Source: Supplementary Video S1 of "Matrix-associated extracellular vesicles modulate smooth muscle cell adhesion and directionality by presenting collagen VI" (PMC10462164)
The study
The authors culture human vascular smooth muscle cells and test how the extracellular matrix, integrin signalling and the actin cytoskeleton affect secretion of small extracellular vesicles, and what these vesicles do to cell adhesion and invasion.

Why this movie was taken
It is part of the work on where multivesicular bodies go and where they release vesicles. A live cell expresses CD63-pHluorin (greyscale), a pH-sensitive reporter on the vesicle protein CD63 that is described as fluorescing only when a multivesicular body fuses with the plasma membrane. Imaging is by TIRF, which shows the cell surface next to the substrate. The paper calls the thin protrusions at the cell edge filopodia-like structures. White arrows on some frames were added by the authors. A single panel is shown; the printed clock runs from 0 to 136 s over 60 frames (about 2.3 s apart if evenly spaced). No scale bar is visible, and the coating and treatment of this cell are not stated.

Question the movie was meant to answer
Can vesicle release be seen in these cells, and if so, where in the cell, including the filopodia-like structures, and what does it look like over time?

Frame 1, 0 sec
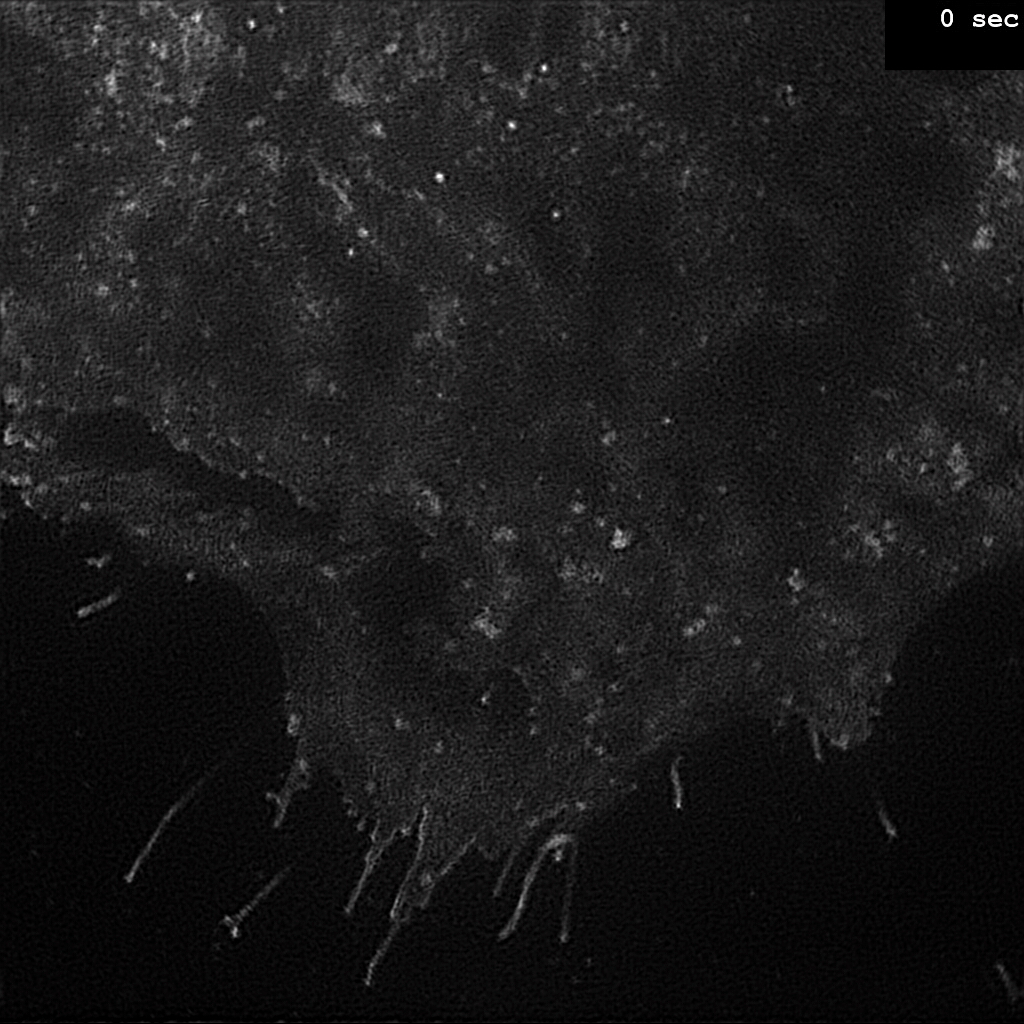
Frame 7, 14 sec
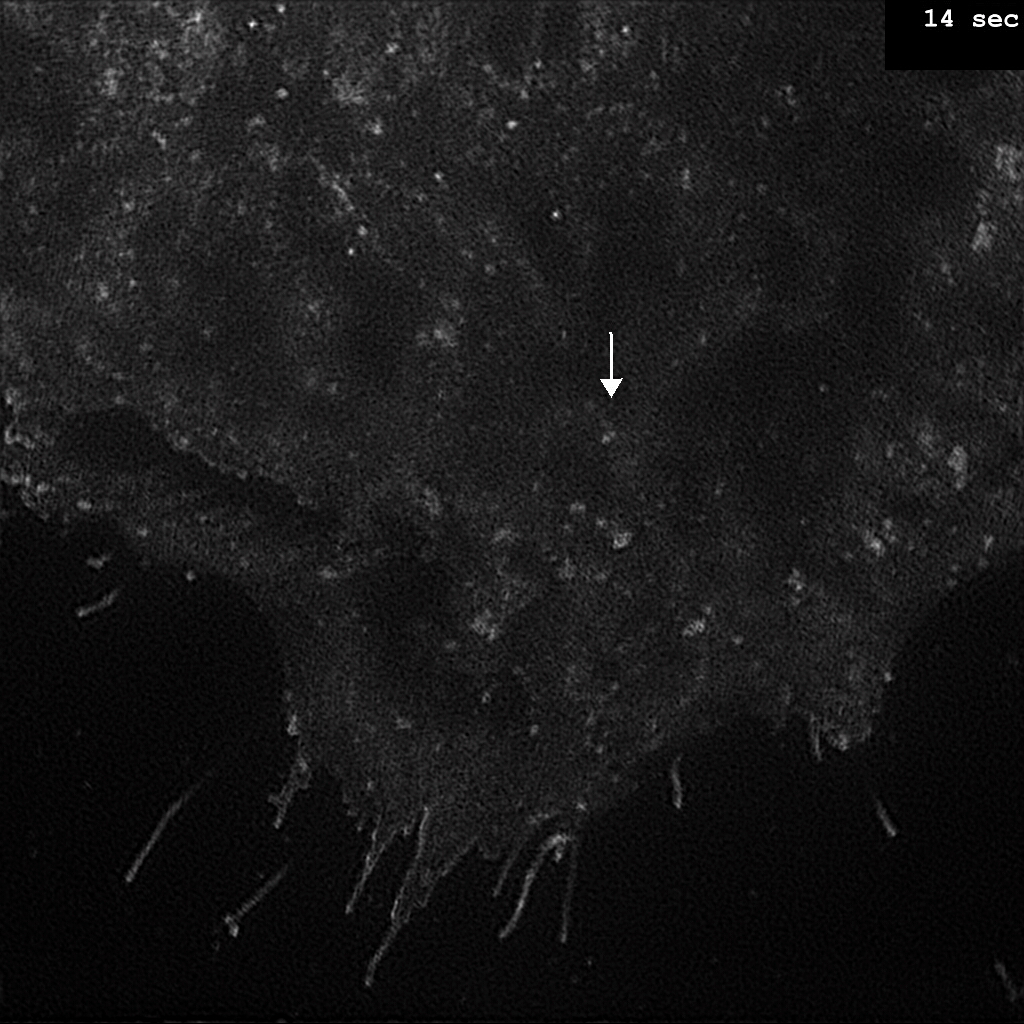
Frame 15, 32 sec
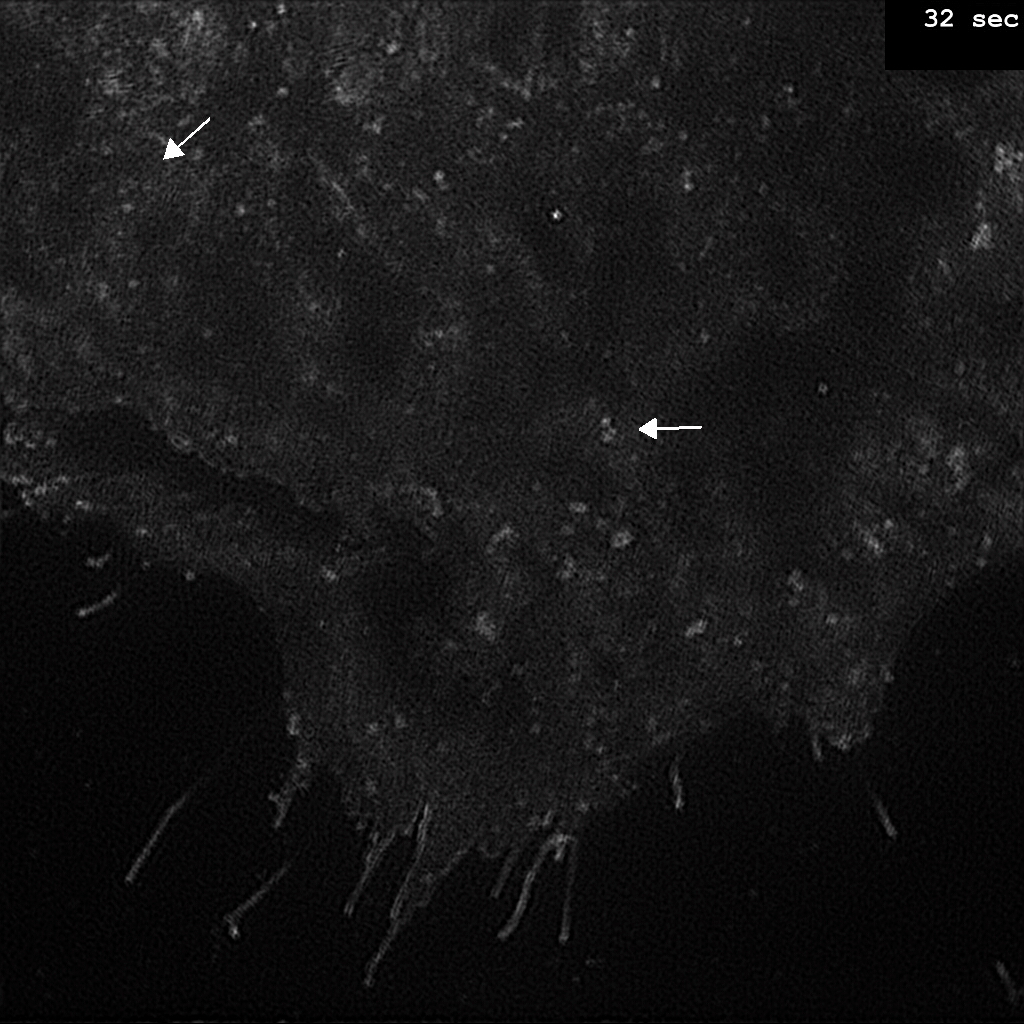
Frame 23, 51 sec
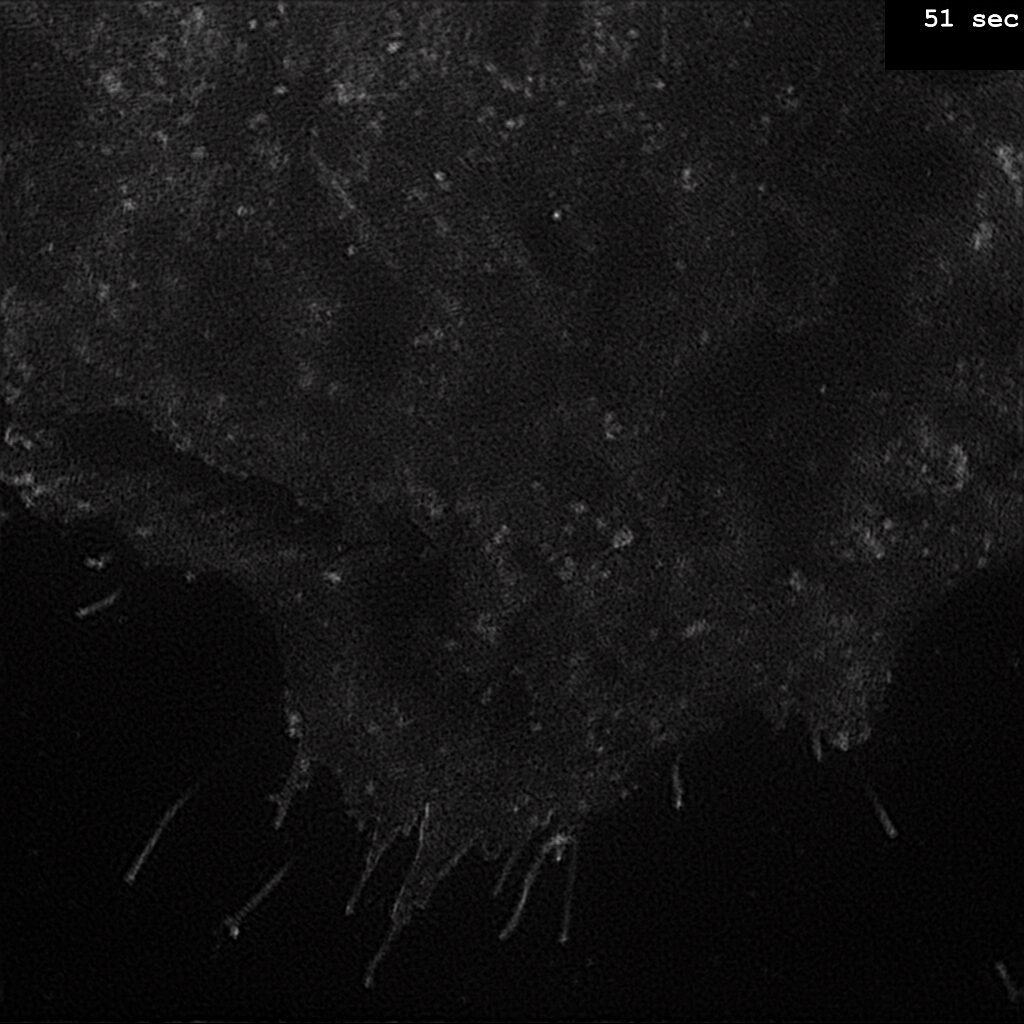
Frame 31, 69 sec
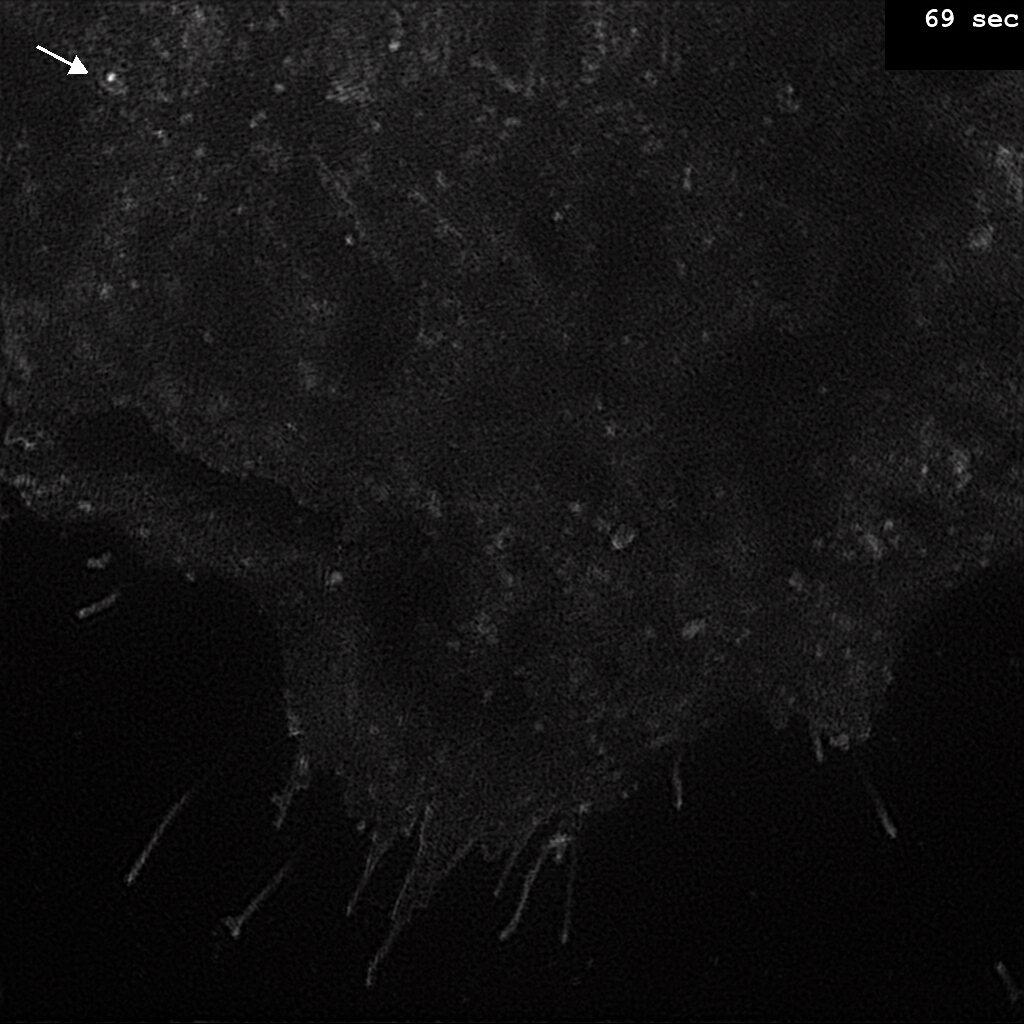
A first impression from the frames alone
Repeated CD63 flashes in one small region of the cell base. Seen: an abrupt striped rise at 7 s, another at the same place at 28-30 s with a halo, and a third very close by at 104 s, while most of the base never flashed. Inference: a preferred docking or fusion zone, one multivesicular body that reseals, reacidifies and reopens, or a reservoir of bodies behind one cortical gap. The interval of about 21 s between the first two flashes is long enough for reacidification to be plausible. A single cell with few events cannot exclude chance.

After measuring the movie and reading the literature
Vesicle release flashes recur at one spot
In one smooth muscle cell, a glow that marks vesicle release flared twice at nearly the same point of the cell base about 21 seconds apart and once more close by 74 seconds later, and 5 of the 10 strong flashes had a close neighbour, but one cell cannot show why.

First, what could not be tested: there is one cell, one colour and one frame per 2.3 s, and 0 of 3 other movies carry the reporter. Why the flashes recur is therefore inference.

What is seen: 3 of 3 flashes named by the first reader are real. At the central site a CD63-positive punctum is lit from the first frame. At 7 s it flares, and a halo around it fades over about eight frames. At 28-30 s it flares again, 4-9 px away by most estimates (one gives 14), with a larger halo (34 against 23; random-site SD 3). About 30 px away, another punctum sits for about ten frames, flashes at 104 s and disappears, leaving a halo.

Fusion followed by spread of CD63 in the membrane fits best, because each halo stays in place and fades. The caution is that my halo detector also fired on a moving bright body late in the movie, so a halo in one frame is not specific, and no diffusion value could be fitted. The stripes are probably a reconstruction artefact of structured illumination: they fall in three direction groups. Their period varies, though, and for the first flash the stripe measure does not exceed one of two static controls.

Five of 10 strong stationary events lie within 40 px of another, in two places; five do not. Four pairs were found where 0.3 are expected (p about 0.001). Three of those pairs share one site, and I curated the list after seeing it, so this favours local recurrence in this cell without proving it.

Resealing and reacidification is the weaker part of the interpretation. The site never goes clearly dark between flashes and the second flash is larger. Neither excludes it: in neurons, receptors released twice at one spot also left residual light, and there bafilomycin supported resealing (PMC4217495). Multivesicular bodies can also stay fused for minutes (PMC6080937), so successive bodies at one site, or one emptying in steps, fit at least as well.

The paper arrows these flashes as bursts, and Figure S2C shows one 90 s frame; I found no analysis of recurrence in Figure 2, Figures S1-S2 or the passages read. The reporter's original paper saw no preferential sites in HeLa cells (PMC5839777). What is left as new is small: one example of consecutive same-site CD63 flashes in a vascular smooth muscle cell.

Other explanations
1. Reseal, reacidify, reopen (0.15). For: same place, about 21 s gap, precedent in neurons with residual light between events. Against: no clear dark phase, second flash larger. Not excluded.
2. Lit cluster bobbing in the TIRF field (0.08). For: a punctum is lit throughout; a moving bright body crosses nearby from frame 53 and also triggers the halo detector. Against: halos at A and C stay in place and decay over about 5-8 frames. No known bobbing object was available as a control.
3. Reconstruction or display artefact. The stripes are probably one: three direction groups, about 14-19, 74-86 and 126-139 degrees, suggesting structured illumination of something that changed between raw exposures. The strongest periods vary from 5.5 to 12 px across events, A frame 4 being 7.1, so the period is not a clean signature, and the methods passages I read do not describe it. It does not readily explain the halos in later frames. 0.05 as full explanation.
4. Chance (0.25). Random placement p about 0.0004-0.007 by distance, but the list was not blind, pairs are not independent, and the fusion-competent area may be smaller than the mask.
5. Drift or bleaching: drift under 2 px overall, smooth bleaching 25.6 to 15.1. Rejected.

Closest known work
NEAREST: PMC4217495 (opened by keyword): TfR-SEP and SEP-B2AR in cultured neurons; 12-19% of persistent events had a second event at the same location, light rarely reached background between them, random placement was rejected, and bafilomycin plus two colours supported kiss-and-run. Same: consecutive release at one lit spot with spread around it. Left as new: one example with CD63-pHluorin in a vascular smooth muscle cell, mechanism untested.
PMC5839777 (opened, part read): source of the reporter; HeLa events scattered, no preferential sites seen in 3 min; similar phenotype in SiHa, HUVEC, MSC. It may concern cell-scale position rather than repeats at a point.
PMC6080937 (keyword): bodies stay fused over 10 min after ionomycin; supports a persistent lit site.
PMC11605659 (keyword): discusses hotspots and preferential release site in beta cells; cites 105.55 s CD63-pHluorin signal in HeLa.
PMC7190671 (keyword): flashes as MVB fusion; no same-site repeat in passages read.
PMC12483517 (keyword): published version of the source.

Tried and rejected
- Gaussian halo widths for diffusion: unstable (C fails), no value claimed.
- Time-reversed detector as false-positive control: 55 reversed vs 35 forward detections, because flashes also end abruptly; random-site halos used instead.
- Stripe ratio as proof of change within a frame: fails for A frame 4 against the second static control.
- Calibrated distances: no scale bar in the movie; pixels only.
- Frame 52 event: excluded; including it gives 6 pairs within 40 px of 11 events.
- Declining amplitude: not seen.
- Literature searches on hotspots showed no CD63 same-site repeat in titles or abstracts.
- Not run: second colour, bafilomycin, more cells, faster imaging (no data).

